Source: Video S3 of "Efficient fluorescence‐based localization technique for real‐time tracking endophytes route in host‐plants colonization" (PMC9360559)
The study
The authors label Bacillus strains used as biological control agents with plasmid-borne fluorescent proteins, inoculate Arabidopsis and sweet sorghum seeds with them, and examine the seedlings by fluorescence microscopy and PCR.

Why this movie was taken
It is one of four similar videos, one per strain. It shows a root of a 7-day-old sweet sorghum seedling (variety Topper 76-6) inoculated as seed with strain PS (Bacillus vallismortis) carrying plasmid pBSU101, which expresses eGFP. Green is fluorescence; eGFP was viewed with a FITC filter set (excitation 490 nm, emission 525 nm) on a Keyence BX710 epifluorescence microscope. No second marker and no uninoculated control appear in this movie. It is a single view filmed with an iPhone from the computer monitor, so the mouse cursor and taskbar are visible and the phone's framing may shift. No clock or scale bar is visible in the first and last frames; the frame interval and the objective used for this video are not stated.

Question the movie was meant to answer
Can eGFP-tagged PS bacteria be seen in the root, where is the green signal, and does it change position over time?

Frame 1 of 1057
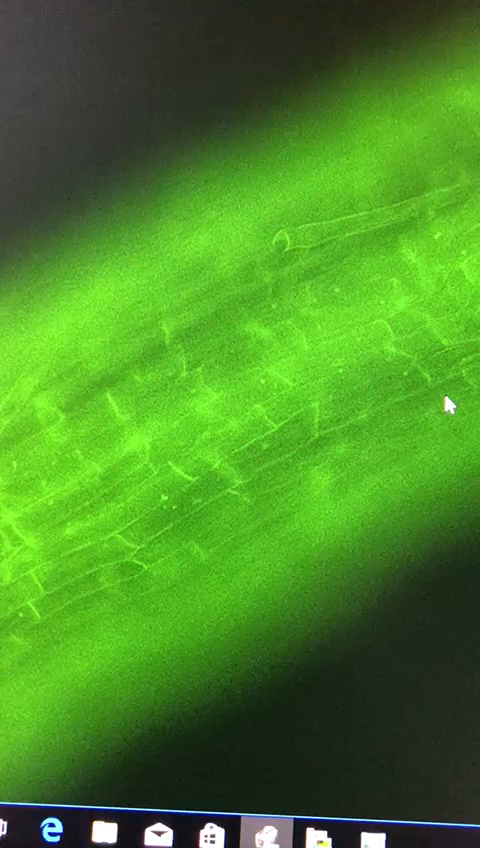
A young sorghum root is sharing its tissue with a bacterial guest. Its epidermal and cortical cells lie end to end in long files, and water, solutes and air move through and between them. In other plants, endophytic bacilli feed on root exudates, enter through root hairs, cracks where lateral roots emerge or gaps between cells, and spread mainly through the apoplast. Here *B. vallismortis* PS came in with the seed, and plasmid-borne eGFP should mark cells that keep the plasmid and make the protein. The movie asks where those cells sit and whether they move.

At the start, the root is intact, with elongated files divided by short end walls. A tube with a rounded end lying along the surface is probably a root hair. Signal fills the whole root as a diffuse glow and is sharper along end walls and some side walls. Bacteria crowded between cells could contribute, but plant walls also fluoresce by themselves: under blue excitation like that used here, lignin does so more than suberin, whereas ferulate mainly needs ultraviolet light [PMC7288016]. Out-of-focus tissue adds haze. The better bacterial candidates are a few small bright specks among the files, though they could be plant granules or debris. Without an uninoculated root, the pattern alone cannot identify PS, and one frame cannot show motility.

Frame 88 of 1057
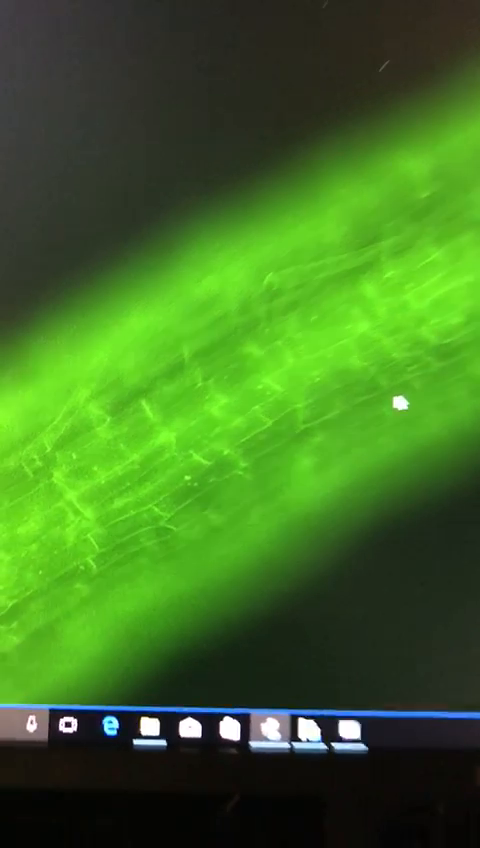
The root held still over this interval, and its possible guests barely moved. The end walls, the cell files and the probable root hair keep the same arrangement, and the whole root shifts and shrinks together with the taskbar, so the phone moved rather than the tissue. In the small cluster of bright specks between two files, the best bacterial candidate so far, the brightest speck keeps its place, while one of its two smaller companions edges sideways by about a tenth of the hair's width.

Swimming *B. subtilis* averages about 16 µm per second at 28 °C in liquid [PMC9069135], so free swimmers should have left their walls if this stretch lasts a few seconds, as phone video probably would. The clustered specks are therefore not swimming freely. The bright one could be a PS cell attached to a wall or held in matrix, or a fixed plant granule. The small nudge of its companion could come from a jostled bacterium or from an organelle in moving cytoplasm. Smaller or dimmer cells could still be moving unseen within the haze.

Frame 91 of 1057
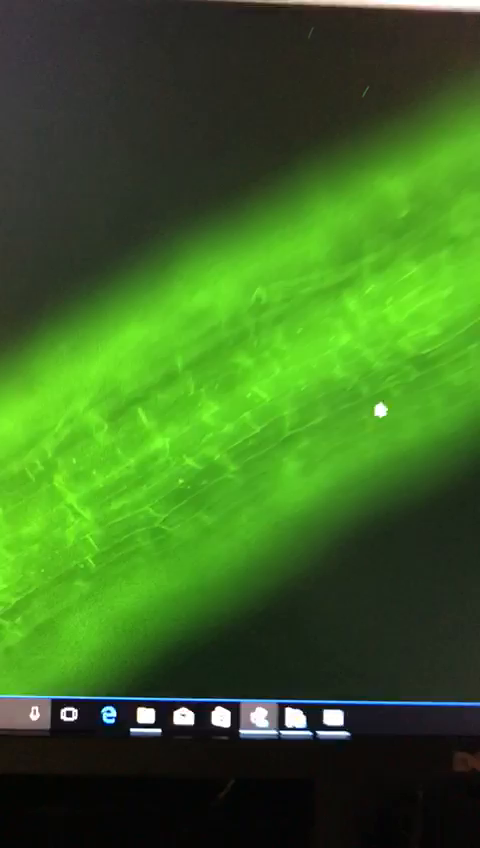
The root and the candidate bacteria show no biological change across these three frames. Where an end wall meets the long side walls near the root's flank, the forked junction keeps its shape, and the bright specks between the files stay beside the same walls. The whole root shifts and shrinks slightly together with the taskbar, so the phone moved again.

This interval says little about motility. If the phone recorded at an ordinary video rate, three frames last about a tenth of a second, in which even a swimming bacillus would go only a few micrometres, probably too little to see here. The signal along the junction is thin and continuous, following the cell outlines, which fits wall autofluorescence at least as well as a row of separate PS cells. A dense film of bacteria between the walls remains possible, because individual rods are not resolved.

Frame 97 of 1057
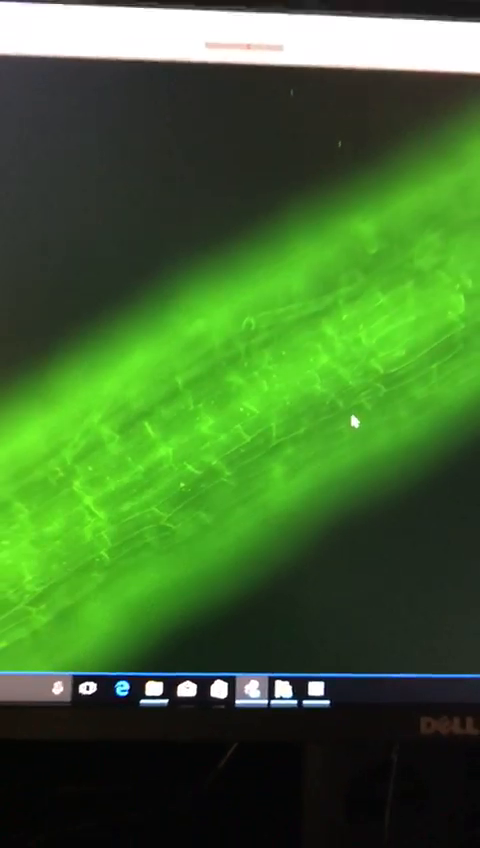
The root and its possible guests again hold their arrangement. The forked wall junction, the end walls along the central files and the rounded tip of the probable root hair keep their spacing, and the specks between the files stay beside the same walls. Six frames are still too few to rule out slow movement.

The phone drew back and brought more of the root into view, including a bright, curved outline at the far end of the sharp files. This structure was outside the picture before, so it is not new growth or bacterial arrival. It could be a root hair base or tip, or a bent cell wall. Hair bases matter because endophytes in other plants often gather or enter there, but its smooth, continuous rim resolves no separate rods and could equally be wall autofluorescence. The slight dimming affects the whole root, so it probably reflects phone exposure rather than loss of eGFP.

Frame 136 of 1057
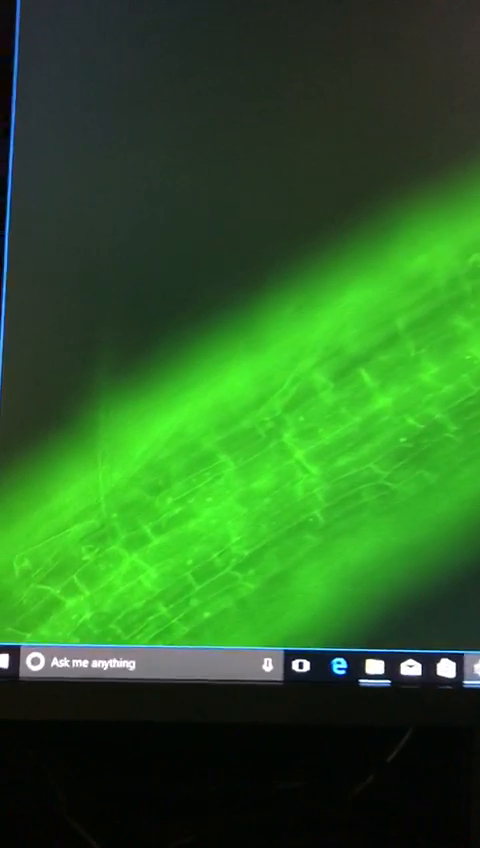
The root and its possible guests hold their arrangement while the phone pans along the monitor to a neighbouring stretch. The forked wall junction and the brightest speck beside it keep their spacing. If this was filmed at about 30 frames per second, just over a second has passed, enough for a free swimmer to cover tens of micrometres. That speck is therefore probably attached, trapped or not a bacterium.

The newly framed stretch shows epidermal or outer cortical cells as nearly closed boxes, with thin signal running continuously around side and end walls. Such even outlining fits wall autofluorescence better than patchy colonies, though a bacterial film stays possible. Small, blurred round dots lie within some outlines; they could be PS, plant granules or nuclei, and depth is unresolved. A faint streak leaving the root's flank is probably an out-of-focus root hair, with no distinct bacteria visible along it. None of this is new growth or arrival.

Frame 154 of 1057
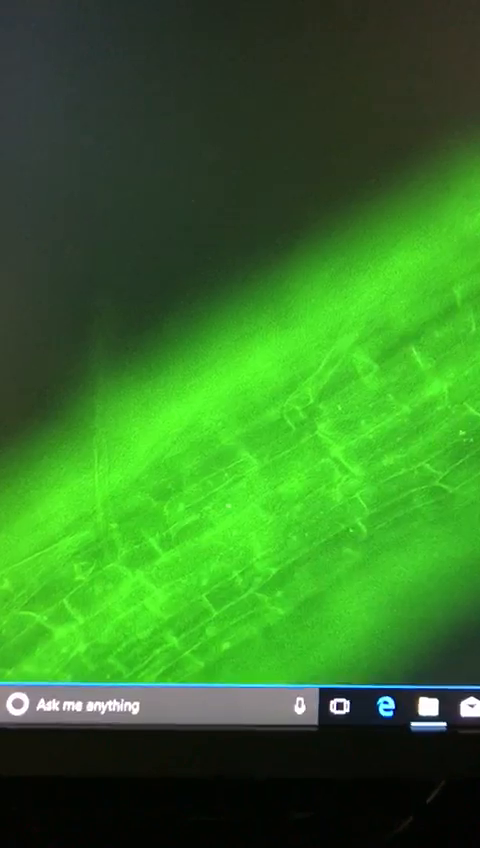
The root keeps its cell pattern, and no bacterium can be seen travelling through it. The phone moves closer and steadies, so the hair at the flank resolves into two thin parallel walls, and another probable hair tube and its box-like base become clearer. Hair, base, end walls and inner files all gain sharpness together, and none softens as another sharpens. The same optical plane is therefore probably still on show, and only the phone's view improved.

The hooked foot on an end wall near the opposite flank is a wall junction becoming resolved in the same way, not growth. A small speck stays beside that wall throughout, and the cluster between the files keeps its place, reading as separate points now that the blur is less. The specks could be attached PS cells or plant granules. The clearer hair shows smooth, continuous edges and no resolved rods, which favours wall fluorescence, though sparse or dim bacteria could be missed.

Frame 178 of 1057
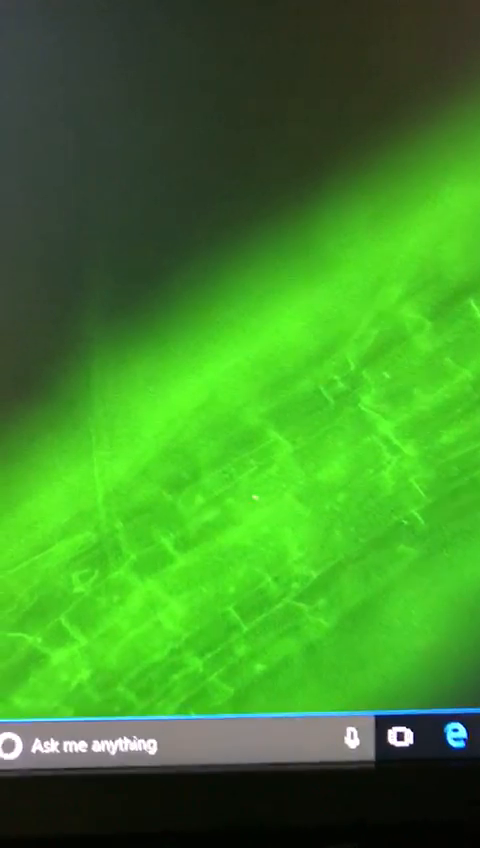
The root shows no growth or rearrangement here, and no bacteria visibly relocate within it. The phone moves closer, enlarging the tissue and taskbar together and carrying the clustered specks and the forked junction out of view, so their disappearance is not dispersal.

The features that stay in view keep their places: the hooked end wall holds its position beside its long side wall, and the round dots within the outer files stay in the same cells. At about 30 frames per second this lasts some 0.8 seconds, long enough for a free swimmer to move noticeably. Probably these dots are bound bacteria, granules or nuclei.

A compact speck in the central files also stays put, but looks paler than its surroundings; it may be an overexposed spot or a screen mark, so it is weak evidence for eGFP. The long walls and the flank hair fade as short end walls remain distinct, which fits directional phone blur rather than a changing wall signal.

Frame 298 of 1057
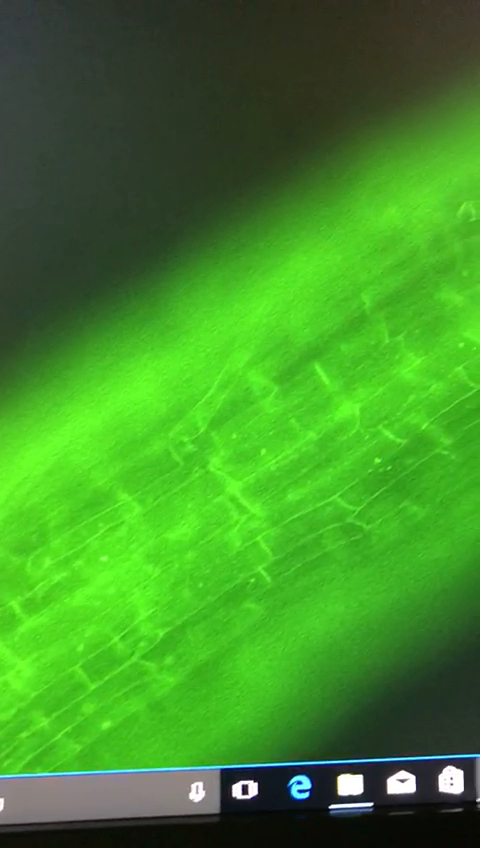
The root keeps its structure, and none of its candidate bacteria visibly changes place. As the phone pans back along the monitor, the forked wall junction re-enters with the same shape and small specks reappear among the nearby files, probably the earlier cluster, which supports the view that they had left the picture rather than dispersed.

The most useful evidence is the speck beside the hooked end wall, which stays there throughout. At about 30 frames per second this lasts some four seconds, long enough for free swimming or flow through an open space to carry a bacterium away. It could be a PS cell held on the wall or in a narrow apoplastic gap, or a plant granule; slow growth or spreading would not show in this time.

The long side walls are distinct again, supporting phone blur as the cause of their earlier fading. The probable hair tube and its box-like base also look clearer, with smooth edges and no resolved rods, so wall autofluorescence remains the simpler explanation for this outline.

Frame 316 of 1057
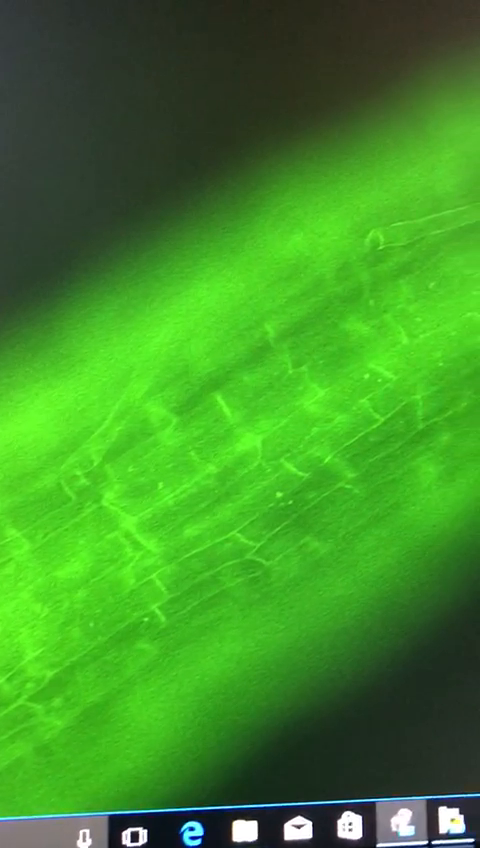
The root and its candidate bacteria again hold their arrangement, with no growth, spread or swimming visible. The forked wall junction, the hooked end wall with its small speck, the bright speck in the central files and the specks near the short end walls further along all keep their spacing while the phone pans along the monitor. At about 30 frames per second this is roughly 0.6 seconds, so a free swimmer should have shifted noticeably, but slow creeping or division would not show. PS cells held on walls or in narrow apoplastic gaps would look like this, and so would fixed plant granules.

The probable root hair returns to view with its rounded end and two thin parallel walls, so it has not newly grown. Its smooth outline encloses no resolved rods or bright clusters, giving no direct evidence here that PS uses the hair as an entry route. Dim or out-of-focus bacteria could still be missed.

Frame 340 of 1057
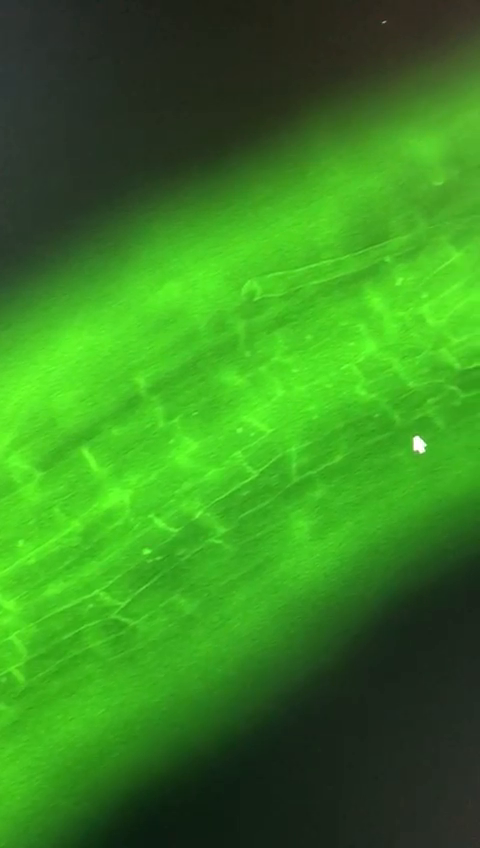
The root and its candidate bacteria keep their arrangement: the forked wall junction, the bright speck in the central files and the specks near the short end walls hold their spacing as the phone pans. The cursor also keeps its place relative to the root, so the specimen stayed still on the monitor. At about 30 frames per second this is 0.8 seconds, again arguing against free swimming but not against slow creeping or division.

The pan shows more of the probable root hair, whose two thin walls run past several neighbouring cells and fade near a faint, curved outline. That outline could be its base or an overlapping cell; which end of the hair is the growing tip remains unclear. The tube again shows no resolved rods. Beyond the known specks, the newly framed files contain branching end walls and a few more small bright dots. These could be wall-bound PS or plant granules, and they are newly in view, not newly arrived.

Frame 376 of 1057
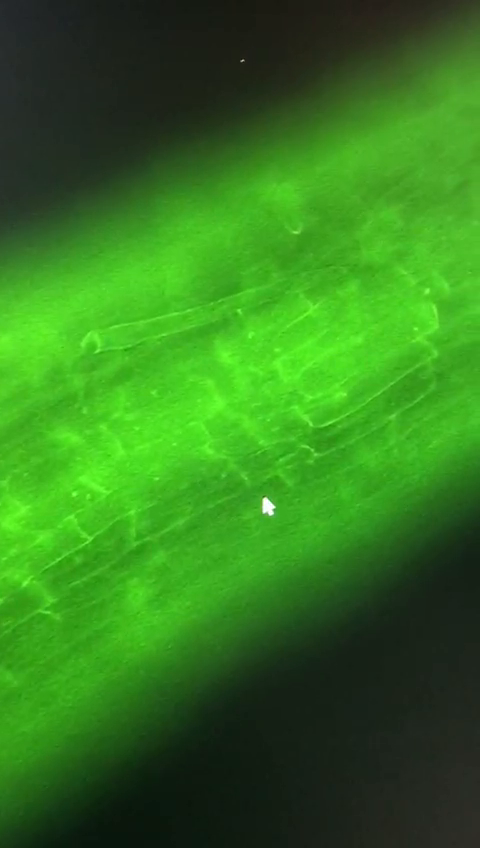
The root and its candidate bacteria hold their arrangement as the phone pans further along the monitor. Over roughly 1.2 seconds, at about 30 frames per second, a small speck beside the probable hair's inner wall keeps its place along the tube, so it is not swimming freely. It could be a PS cell attached to the hair, or a granule in an overlapping cell. The hair's walls stay smooth, with a brighter rounded cap where wall seen edge-on, or some cytoplasm, may add signal. No resolved rods gather there.

The newly framed cells show long side walls meeting bright, bent end walls, with a few dots nearby. Continuous outlines still favour wall autofluorescence, though apoplastic bacteria could contribute. A small U-shaped edge near the flank, already in view before, keeps its position relative to the hair and may be another hair tip. The earlier speck cluster leaves the picture with its surrounding tissue, so this is not dispersal.

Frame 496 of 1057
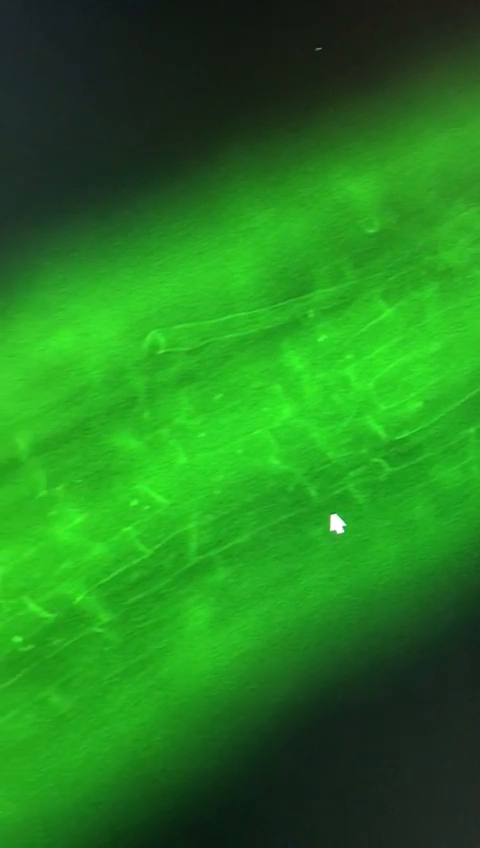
The root and its candidate bacteria hold their arrangement while the phone pans along to the monitor's edge and returns. Over about four seconds, if filmed at 30 frames per second, the speck beside the probable hair's inner wall and the dots in nearby files keep their places among the walls. PS cells attached or trapped in the apoplast would do this, as would plant granules; slow creeping or division would not show.

The U-shaped edge near the flank reads more clearly as the tip of a short tube, with a broad, blurred glow leading to it. It is probably a root hair slanting through the focal plane, and the glow could be its out-of-focus base rather than a bacterial colony. It does not lengthen. The stretch briefly shown beyond has hooked, branching end walls but no resolved rods. Root-wide dimming and recovery fit phone exposure, not changing eGFP.

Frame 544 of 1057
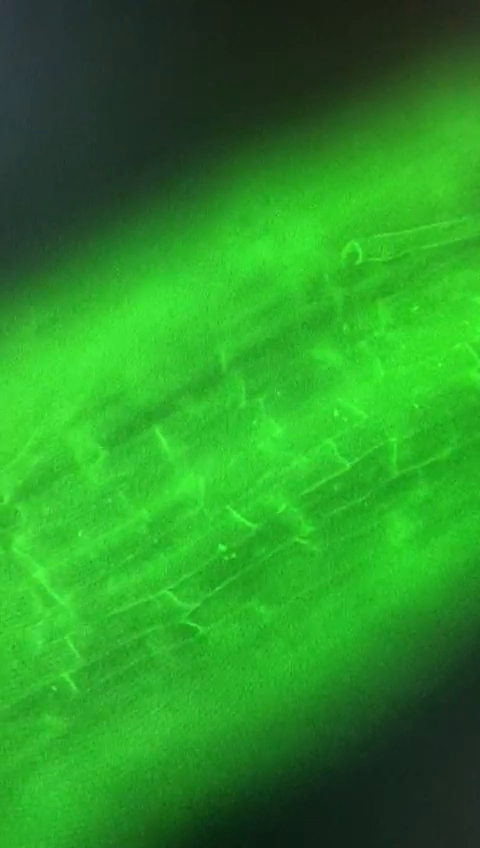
The root keeps its arrangement as the phone pans back along the monitor, and the compact group of bright specks returns beside the same short end wall. Its brightest speck lies where it did at the start, but its two smaller companions do not. They have crept round relative to it and to the walls by roughly a sixth of the hair's width, so their line, once roughly across the picture, is now tilted. Because the walls around them hold, this is movement inside the root and not phone motion. It also means that the monitor was showing a changing picture.

The creep is too slow and too short for swimming, and it is spread over many seconds, with nothing measurable within this last interval. PS cells jostled in a small space could move like this. So could plant organelles carried or shaken in living cytoplasm, which the position inside a cell outline makes at least as likely.

The stretch coming into view has long side walls joined by slanted, kinked end walls, and one longer oblique wall. These are thin, continuous lines without resolved rods, so wall autofluorescence remains the simpler source. Their brief brightening and paling affects the surrounding tissue too, so it probably reflects phone exposure or viewing angle. The probable hair keeps its rounded cap and does not lengthen.

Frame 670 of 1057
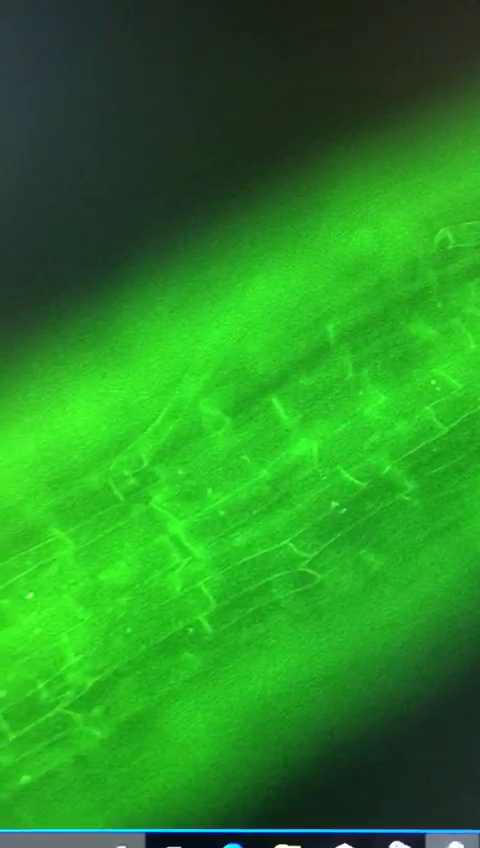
The root keeps its architecture, but not all of its small bodies stay put. Near a slanted end wall among the inner files, a small speck slides past its brighter neighbour by about a fifth of the hair's width over these four seconds or so, if filmed at 30 frames per second, while the walls around both hold still. In the compact group the brightest speck stays beside its short end wall, and its companions shift only slightly. Another speck in the same tissue does not move measurably.

Neighbouring specks moving unequally cannot be explained by phone motion. The slow slide lies inside a cell outline, so an organelle in living cytoplasm is a natural explanation; a PS cell inside or against the cell is another. Bright bodies crossing the tissue at swimming speed are not seen.

One of the kinked end walls from the last note reads at times as a smooth, rounded end joining two long side walls, and at times as a kink again. The change back and forth within a second or so fits phone blur along the root, so it is probably a slanted end wall and not a hair tip, and it does not grow.

As the phone pans, the probable flank hair and its box-like base return, with thin, continuous walls and no resolved rods. They still give no direct evidence of bacterial entry there.

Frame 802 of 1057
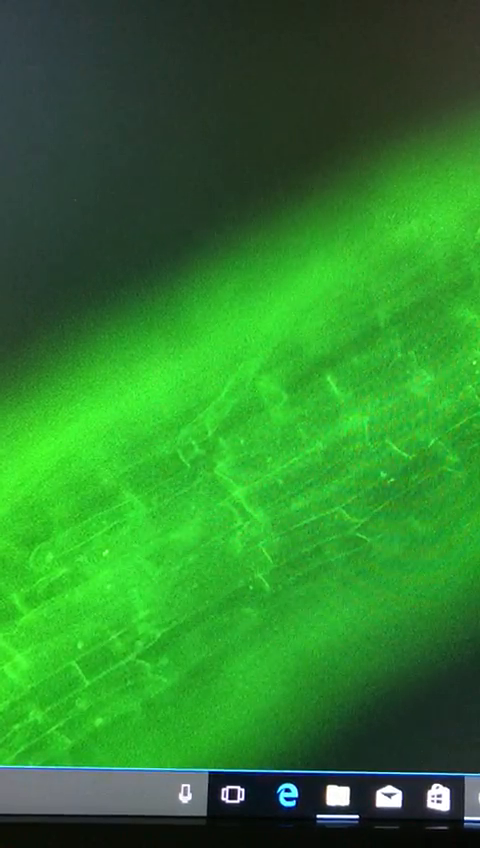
The root holds its arrangement for another four seconds or so, if filmed at 30 frames per second, and its specks show little further movement. The brightest speck of the compact group stays beside its short end wall as the phone draws back and brings in more tissue, and has now kept its place for about ten seconds. Its two companions stay close to their recently shifted positions, so the creep is uneven in time. That argues against swimming or flow through an open channel. PS cells fixed or jostled in a narrow space remain possible, as do plant organelles. Division would still be too slow to show.

A rounded cell end returns among the inner files, with adjoining box-like cells whose walls again run as thin, continuous outlines with no resolved rods. Its two side walls run on to an ordinary end wall, so it is probably a tapered cell within a file. In this wider view the specks lie scattered among the files, mostly inside cell outlines. The doubtful end near the opposite flank shows as an angular kink again, through screen interference, which supports a slanted end wall.

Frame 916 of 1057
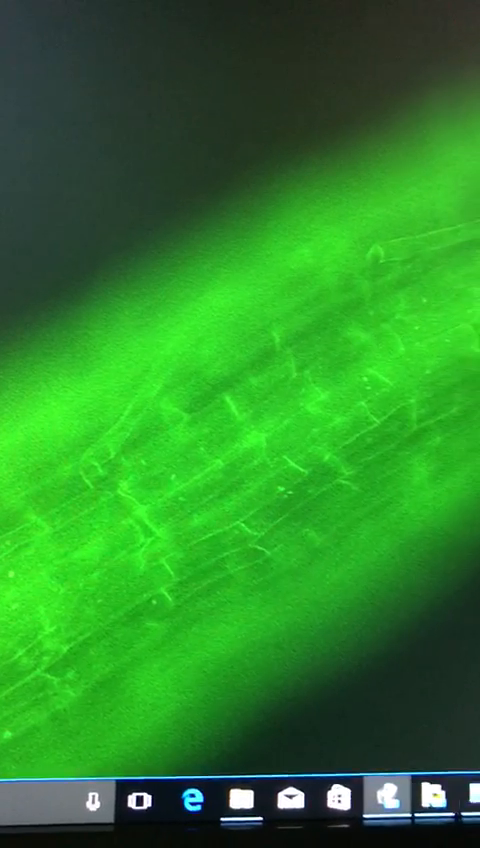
The root keeps its walls in place for roughly another 3.8 seconds, if filmed at 30 frames per second, while some of its specks continue to creep. In the compact group the brightest speck stays beside its short end wall, but one companion moves a further tenth or so of the hair's width. The speck near the slanted inner end wall comes back into view on the far side of its earlier track, so that it and its brighter neighbour now lie in a different line. It is probably the same body, although it was out of the picture for part of the time. The single speck beside the hooked end wall shifts at most slightly.

Unequal, slow drift of this kind fits organelles in living cytoplasm or bacteria jostled where they sit; it does not fit swimming. Other specks that hold still show that the drift is not a shift of the whole image.

The end near the opposite flank keeps its kinked junction with its side walls as the screen interference fades, as expected for a slanted end wall between cells.

The probable root hair at the near flank returns to view with its small bright cap and two thin walls. It has not newly grown, and no resolved rods gather along it.

